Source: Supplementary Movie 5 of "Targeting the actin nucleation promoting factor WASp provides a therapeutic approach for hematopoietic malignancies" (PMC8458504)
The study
The authors study WASp, an actin regulator found only in blood-lineage cells, and a small molecule (SMC #13) selected by computer screening to bind it. They test the compound on malignant blood cells and on healthy ones, either resting or activated.

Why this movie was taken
It is the vehicle (DMSO) control for resting cells, one of four healthy-donor conditions (resting or activated with PMA and ionomycin, each with vehicle or SMC #13). Human peripheral blood mononuclear cells (PBMCs), not activated, were incubated for 24 h, then seeded on a chambered coverslip coated with ICAM-1 and SDF-1α and left about 30 min to settle. Single panel, transmitted-light DIC, 20× objective, no fluorescent marker. Coloured lines are tracks of individual cells made automatically with TrackMate in ImageJ; what the colours encode is not stated. One frame every 5 s for 20 min; printed clock 00:00 to 20:00 (min:s). Scale bar 20 µm.

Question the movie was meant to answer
Do resting, vehicle-treated PBMCs move on this surface, and if so how far and in what manner?

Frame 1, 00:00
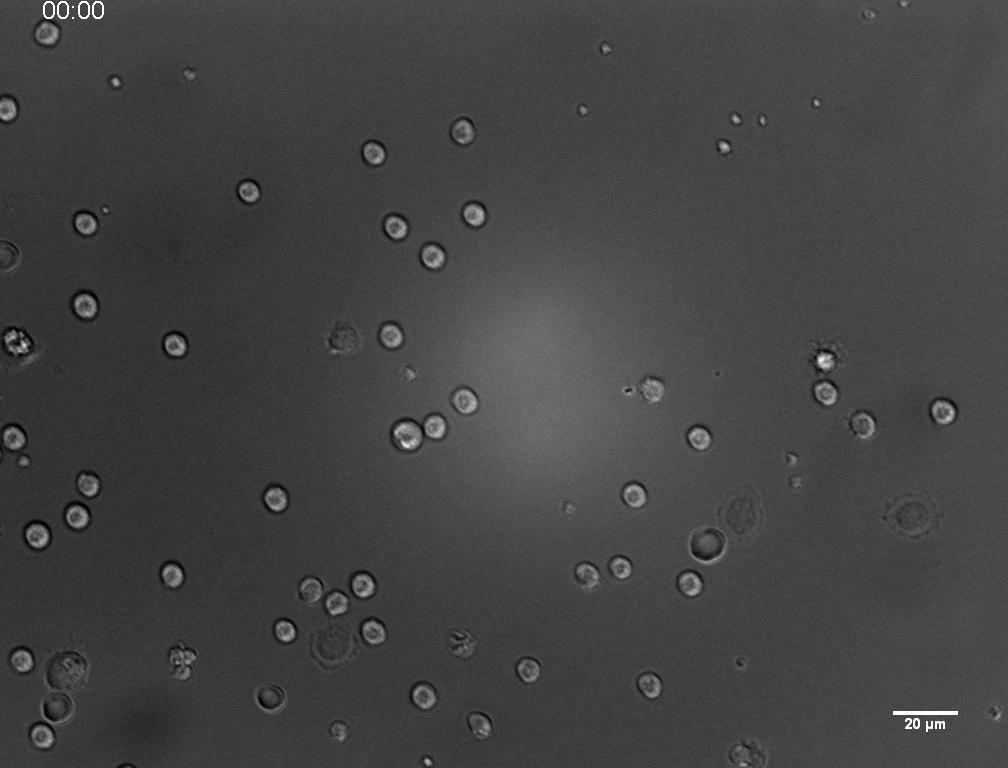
These are resting blood mononuclear cells from a healthy donor, settled on a surface that imitates an inflamed vessel wall. ICAM-1 is the ligand for the integrin LFA-1, and SDF-1α (CXCL12) signals through the receptor CXCR4. From other work, CXCR4 signalling can raise LFA-1 affinity and drive Rac- and Cdc42-dependent actin assembly. Cdc42 opens autoinhibited WASp, which lets Arp2/3 build branched actin, helping the cell to polarise, with protrusion in front and myosin-driven retraction behind. With vehicle alone, WASp is untouched, so this movie asks how much resting cells move by themselves.

At the start most cells are round, compact and about 7–8 µm wide, the size of resting lymphocytes, with no clear leading edge or uropod; a cortex under even tension would hold that shape. One exception, a coarsely granular cell at the edge of the field, carries a thin lamella on one side only, so it is probably a polarised, living myeloid cell. Few cells touch, so there is little of the clustering often seen after activation. A few low-contrast cells have flattened to roughly 15–18 µm with a thin, scalloped rim around a central body, probably adherent monocytes or possibly dying cells. The smallest bodies are probably platelets or cell fragments, and some smooth or lobed cells may be damaged after the day in culture. One still frame cannot show whether the round cells are firmly attached or motile, and no tracks are drawn yet.

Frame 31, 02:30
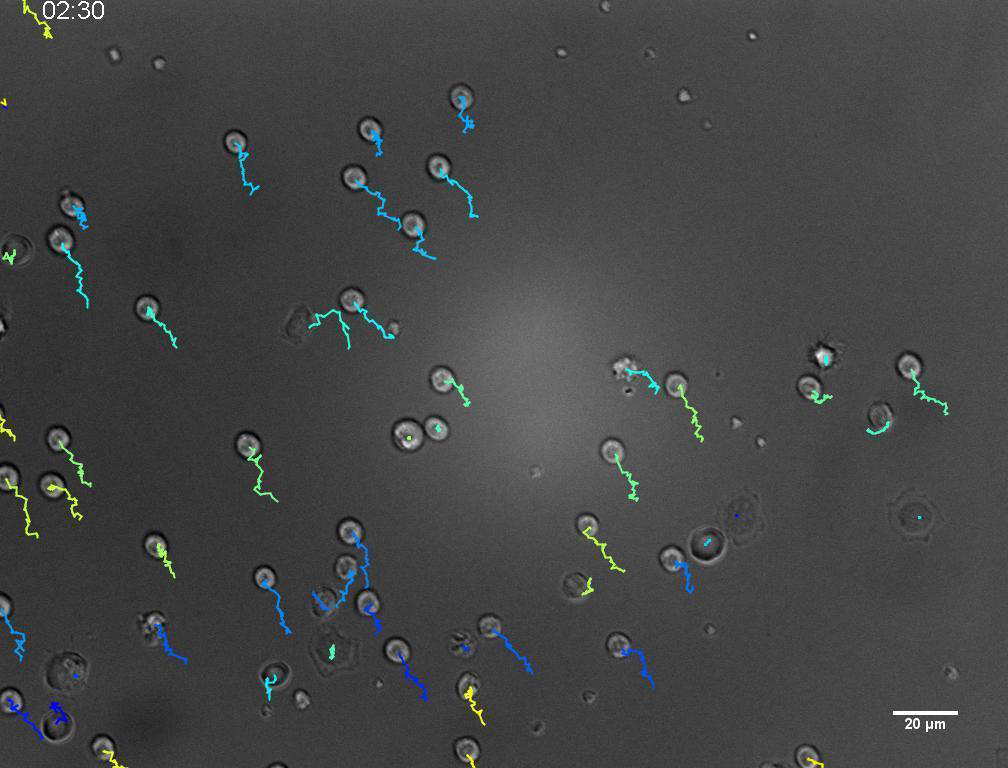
Most of the resting cells are probably being carried rather than crawling. The round lymphocyte-like cells shift roughly 10–20 µm in nearly parallel directions, without elongating or forming a leading edge or uropod, and the small platelet-sized bodies travel the same way. The broadly spread cells, and a round pair, hold their positions, so this is not stage drift; slow fluid flow over loosely held cells fits best. Their speed, about 4–9 µm/min, overlaps that of crawling lymphocytes, so track length alone does not measure motility. These cells have sedimented but show little sign of firm LFA-1–ICAM-1 adhesion.

At least four low-contrast, flattening cells behave differently. One changes outline as it moves, first with the drift and then turning across it. A second shifts about 8 µm against the drift. A third spreads a scalloped rim and curves across the drift, and a fourth edges a few micrometres sideways while its round neighbour is carried past. This suggests genuine amoeboid crawling, presumably driven by actin protrusion on engaged integrins, by a minority of lymphocytes or monocytes. The first cell therefore looks alive rather than dying. The granular cell with the thin lamella swings that lamella round and leaves at the edge of the field.

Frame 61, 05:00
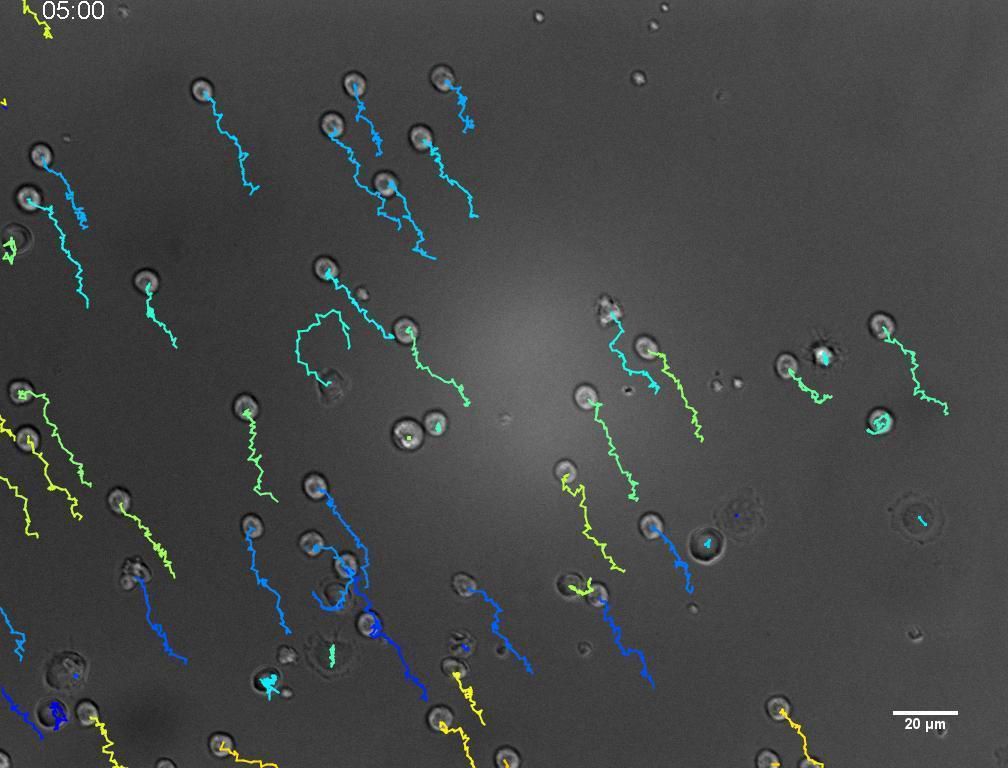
The resting population is still mostly passive. Round cells travel another 8–19 µm along the same heading without polarising, and a fragmented, granular cell that is probably damaged is carried at a similar rate, as are the tiny bodies. Not every round cell is loose, though: the round pair stays anchored. One drifting cell stalls for about a minute before moving on, which may reflect brief, weak tethering, perhaps through LFA-1 and ICAM-1, rather than firm arrest.

The best evidence of true crawling is the flattened cell that was turning across the drift. It completes a U-turn and covers about 20 µm almost directly against the flow, changing outline as it goes. Fluid cannot carry it that way, so it presumably pulls on adhesions with actin-driven protrusion and myosin contraction. The other flattened cells do less. The one that had spread a scalloped rim pulls it in, rounds up and stops, shifting only about 2 µm; because it is not swept away, rounding has not cost it its attachment. Two more stay flat and move only a few micrometres. The spread cells remain anchored.

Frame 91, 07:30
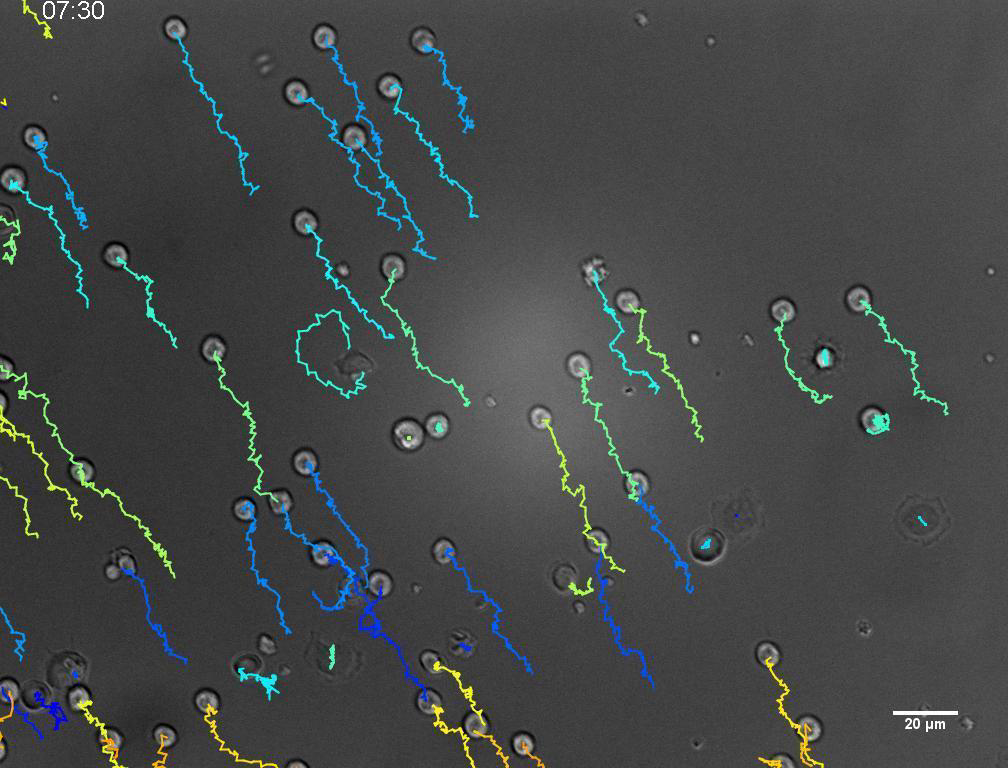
The flattened crawling cell is now exploring rather than migrating. It moves across the drift, then turns downstream, and its path almost closes on itself: after roughly 60 µm of travel it lies less than 10 µm from where it began. Its body widens into an irregular, asymmetric sheet as it turns, as expected if actin protrusion shifts around the cell edge while adhesions hold against the fluid. A uniform SDF-1α coating would provide no fixed direction, so the chemokine probably stimulates movement here without steering it.

A smooth, dark-centred cell that had been jittering in place near a spread cell shifts about 8 µm, largely with the drift. It keeps its smooth outline and its width of about 9–10 µm, with no rim or protrusion, so it has not spread; it probably slipped a loose attachment and may not be healthy.

The round majority remains unpolarised and is carried another 6–21 µm along the common heading. Two neighbours nearly stop in the last minute or so, from either weak tethering or locally slower flow. The spread cells and round pair stay anchored, as does the former crawler that rounded up.

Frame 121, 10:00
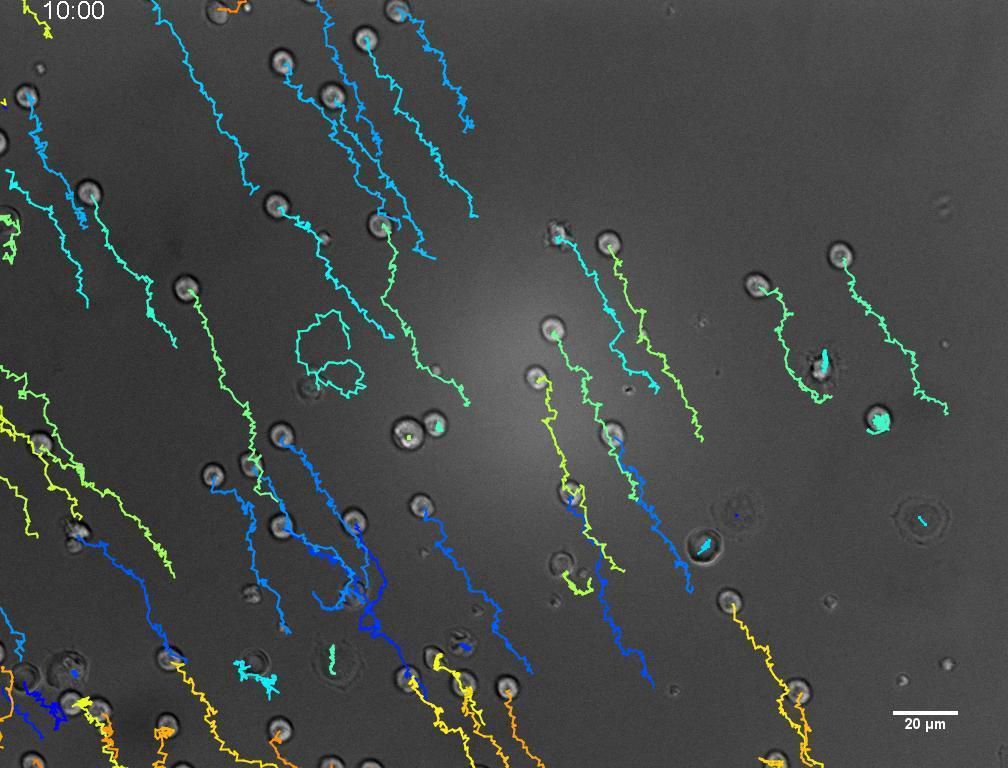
The looping crawler has turned yet again. It first moves across the drift, then swings upstream, ending about 15 µm from its previous position and just outside its earlier loop. Its broad, irregular body narrows to a more compact outline as it advances, as expected if actin protrusion alternates with myosin contraction while its adhesions resist the fluid. Repeated turning without a lasting front suggests motile machinery that works but does not stay polarised.

Most round cells remain passengers, carried another 9–21 µm without elongating, at rates similar to the granular, probably damaged cell. A few now hold, however. One cell that had been drifting stays within about 1–2 µm for the whole interval beside a flattened cell, while a neighbour roughly 13 µm away is carried about 10 µm. Locally slow flow is therefore unlikely; tethering is probable, through LFA-1–ICAM-1 or contact with the adjacent cell. The held cell becomes oval and slightly pointed rather than flattening into a sheet, as a cell pulled on one side might, so arrest alone has not triggered spreading or crawling. The spread cells and round pair remain anchored.

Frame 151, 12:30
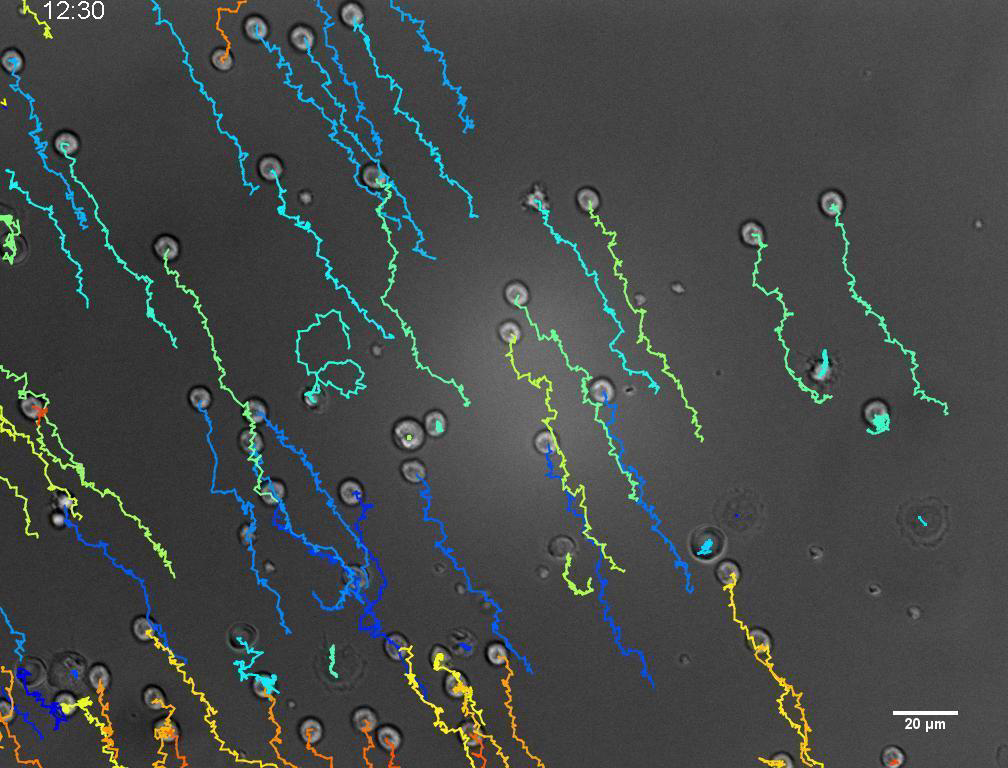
At least two resting cells now show active motility of different kinds. A compact, nearly round cell near the upper edge travels about 15 µm steadily against the drift, roughly 6 µm/min, while its neighbours are carried the other way. It must be gripping the surface, presumably using actin protrusion and integrin adhesion, with any leading edge too small or thin to resolve here. That tempers my earlier reliance on shape: roundness alone does not rule out crawling, and direction is the better test.

The looping crawler, by contrast, has nearly stopped. It first spreads into a fan roughly 11 µm across, then narrows and rounds up within a few micrometres of where it began. Protrusion was probably followed by contraction or loss of adhesion, without sustained polarity.

Most round cells remain passengers, moving about 9–24 µm on the common heading, with the granular cell at a similar rate. The cell held beside a flattened neighbour has still moved only 1–2 µm, strengthening the case for tethering.

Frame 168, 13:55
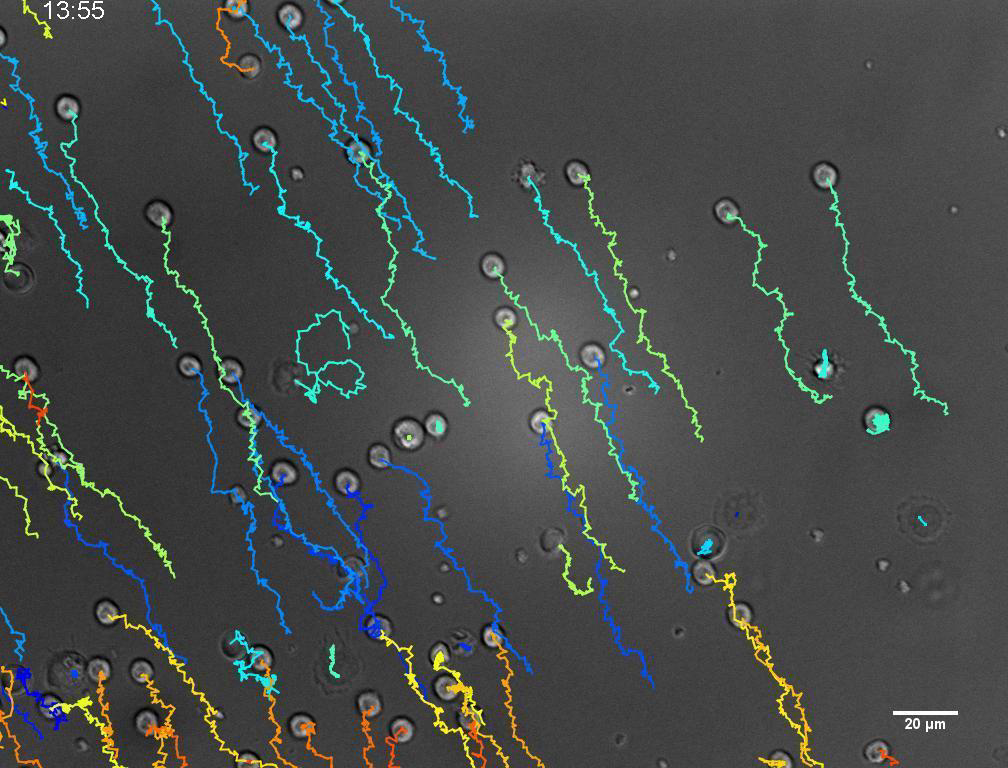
The looping crawler recovers its motility, so its rounding was a pause rather than detachment. It re-flattens into a broad, low-contrast, irregular sheet and shifts about 10 µm, partly along the drift. Its change of shape, more than its direction, suggests renewed actin protrusion on surviving adhesions.

The compact upstream crawler turns roughly 90° and covers about 8 µm across the drift, keeping a speed near 6 µm/min. At the edge of the field a smooth, dark-centred cell moves about 10 µm against the drift, but it shows no protrusion of its own. A bright, granular cell with a faint lamella comes into view directly behind it, so it is probably being pushed or towed; the granular cell is the likelier third crawler.

Most round cells are still carried, typically 6–15 µm, with the granular, fragmented cell at a similar rate. Fluid flow is now visible directly: in the last half-minute a blurred body, still suspended above the coverslip, sweeps along the same heading at about 65 µm/min, some ten times faster than the settled cells. Two passengers are deflected sideways as they pass anchored cells, one after slowing for about a minute; physical obstruction or brief cell–cell contact could explain this without crawling. The tethered cell beside its flattened neighbour remains within about 2–3 µm.

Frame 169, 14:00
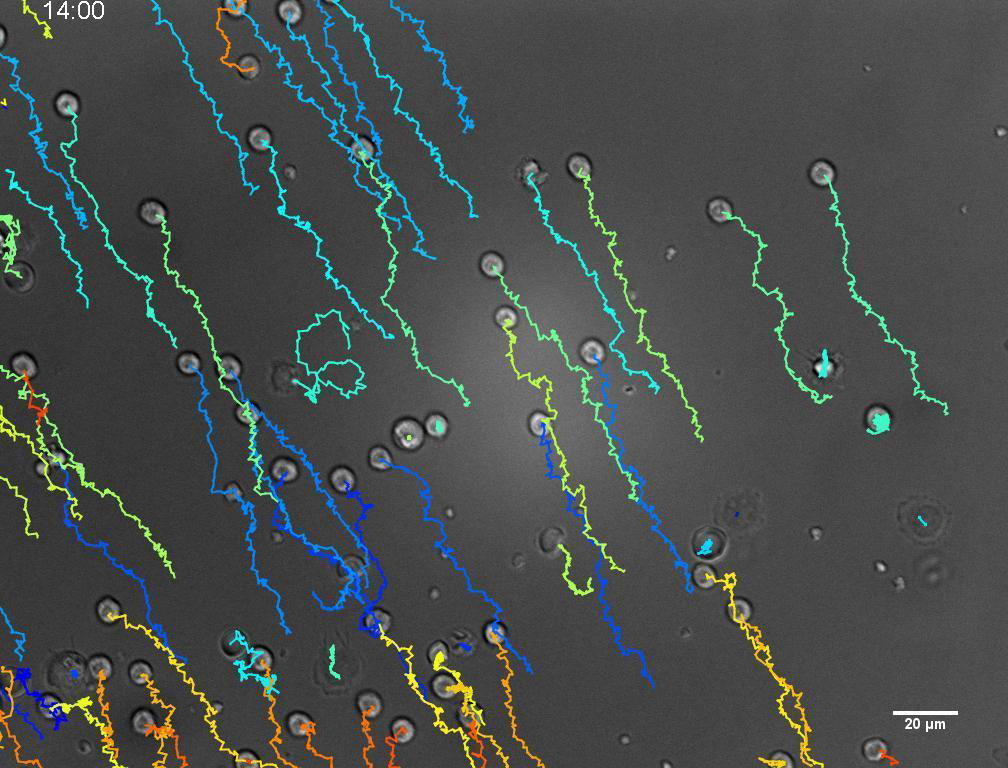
Five seconds is too short for any cell to change state, but the interval does show how loosely the round cells are held. At their mean rate they should move only about 0.5 µm, yet several step 1–2.5 µm, and in differing directions: most along the drift, some partly sideways, and one or two slightly back against it. The spread cells and round pair hardly move, so tracking error or stage shake is unlikely to explain all of it. Thermal jiggling, which for a free body this size should be of the order of 1 µm in 5 s, and small fluid fluctuations acting on barely attached cells probably do, which would also give the tracks their zigzag. The platelet-sized bodies hop similarly. The blurred, suspended body moves about 6 µm along the common heading in the same 5 s, as expected for something carried in faster fluid above the surface.

The former crawler confined to a tight knot of track is still round and shifts by only about 1 µm or less, as expected for a cell jiggling on a short tether.

The looping crawler keeps its flattened, irregular outline, and the compact upstream crawler barely shifts. Actin-driven crawling at about 6 µm/min could not be distinguished from jitter over a single interval.

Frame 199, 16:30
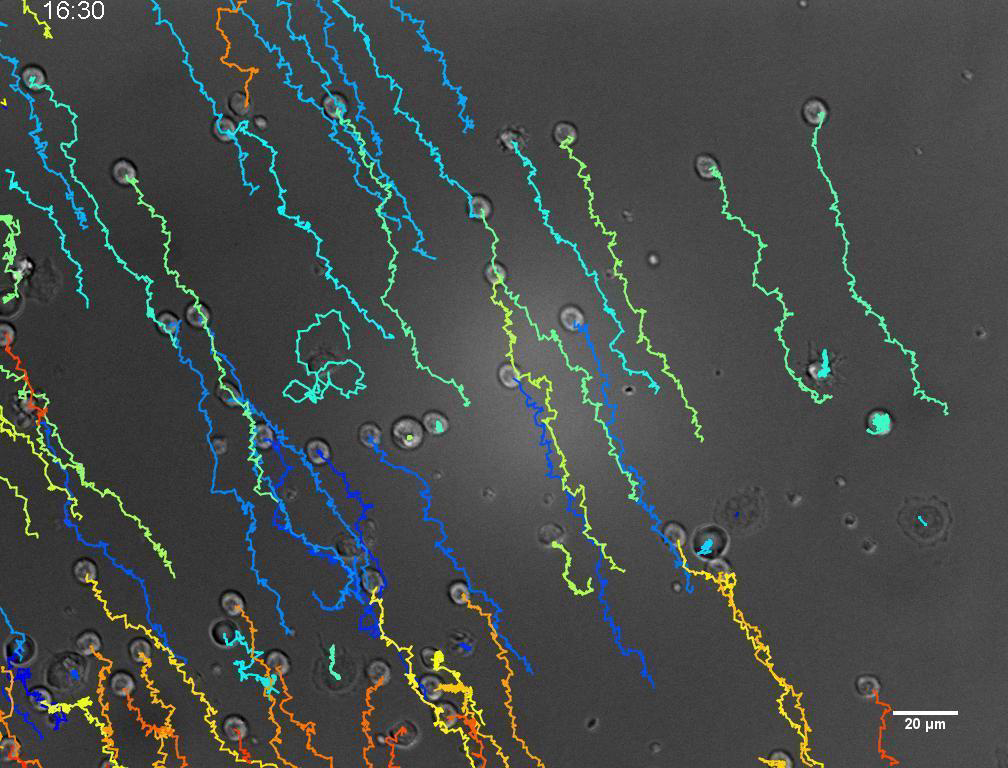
The clearest polarised crawler of the movie now comes into view. The bright, granular cell moves about 12 µm, partly against the flow, and spreads a broad, ruffled lamella roughly 11 by 14 µm wide ahead of its compact body. That is the shape expected of branched-actin protrusion in front with a contractile rear; the granules suggest a myeloid cell, perhaps a monocyte or granulocyte. The smooth cell keeps just ahead of its body, in contact.

The looping crawler turns again, completing a second small loop: it first edges away, then doubles back over its own track, ending about 12 µm from where it was, mainly across the drift. It stays a faint, irregular sheet. The compact crawler resumes moving against the flow, covering about 11 µm, and becomes fainter, perhaps by flattening. As it meets a drifting round cell, that cell stops and shifts sideways and slightly back, so contact probably deflects it.

The suspended body slows from about 65 to 20 µm/min as it comes into focus, as expected when a particle settles into slower fluid near the glass. Anchored cells also redirect passengers: one round cell slides around a firmly held cell and continues downstream, while the next stalls behind it. This repeat favours physical obstruction, though brief adhesion remains possible. Most round cells remain unpolarised, carried about 8–20 µm. The round pair and the cell in the tight knot stay put.

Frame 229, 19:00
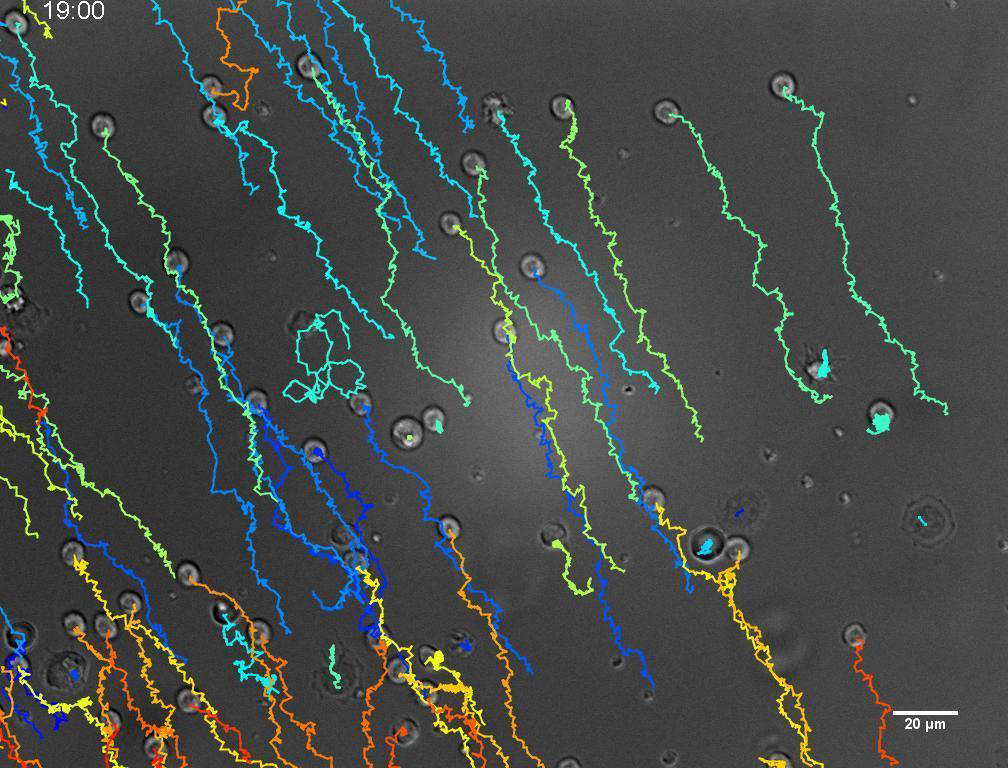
Passive transport still dominates, but the granular cell shows what sustained, polarised crawling looks like here. Its lamella swings round to point upstream and stays broad while the body follows about 11 µm, largely against the flow, at roughly 4 µm/min. It needs firm adhesion to advance that way, and its front has now persisted for several minutes, unlike that of the other crawlers.

The compact crawler that had been moving against the flow turns back and travels about 10 µm mainly with the drift, ending rounder and sharper. It may have steered itself, or lost integrin grip and become a passenger; direction no longer separates the two. The looping crawler crosses the inside of its earlier loop and shifts about 13 µm, also roughly downstream. It remains a faint, irregular sheet, so crawling on adhesions is still likelier than being carried.

The passenger stalled behind the anchored cell stays there for more than a minute, then slips around the opposite side from its predecessor, further favouring physical obstruction over specific adhesion. A round cell near the round pair stays within 1–2 µm throughout while its neighbour travels about 10 µm, suggesting tethering without spreading.

Most round cells are carried about 7–21 µm, the fragmented cell about 11 µm. The round pair holds. In the last seconds two blurred, suspended bodies enter, moving fast along the drift.

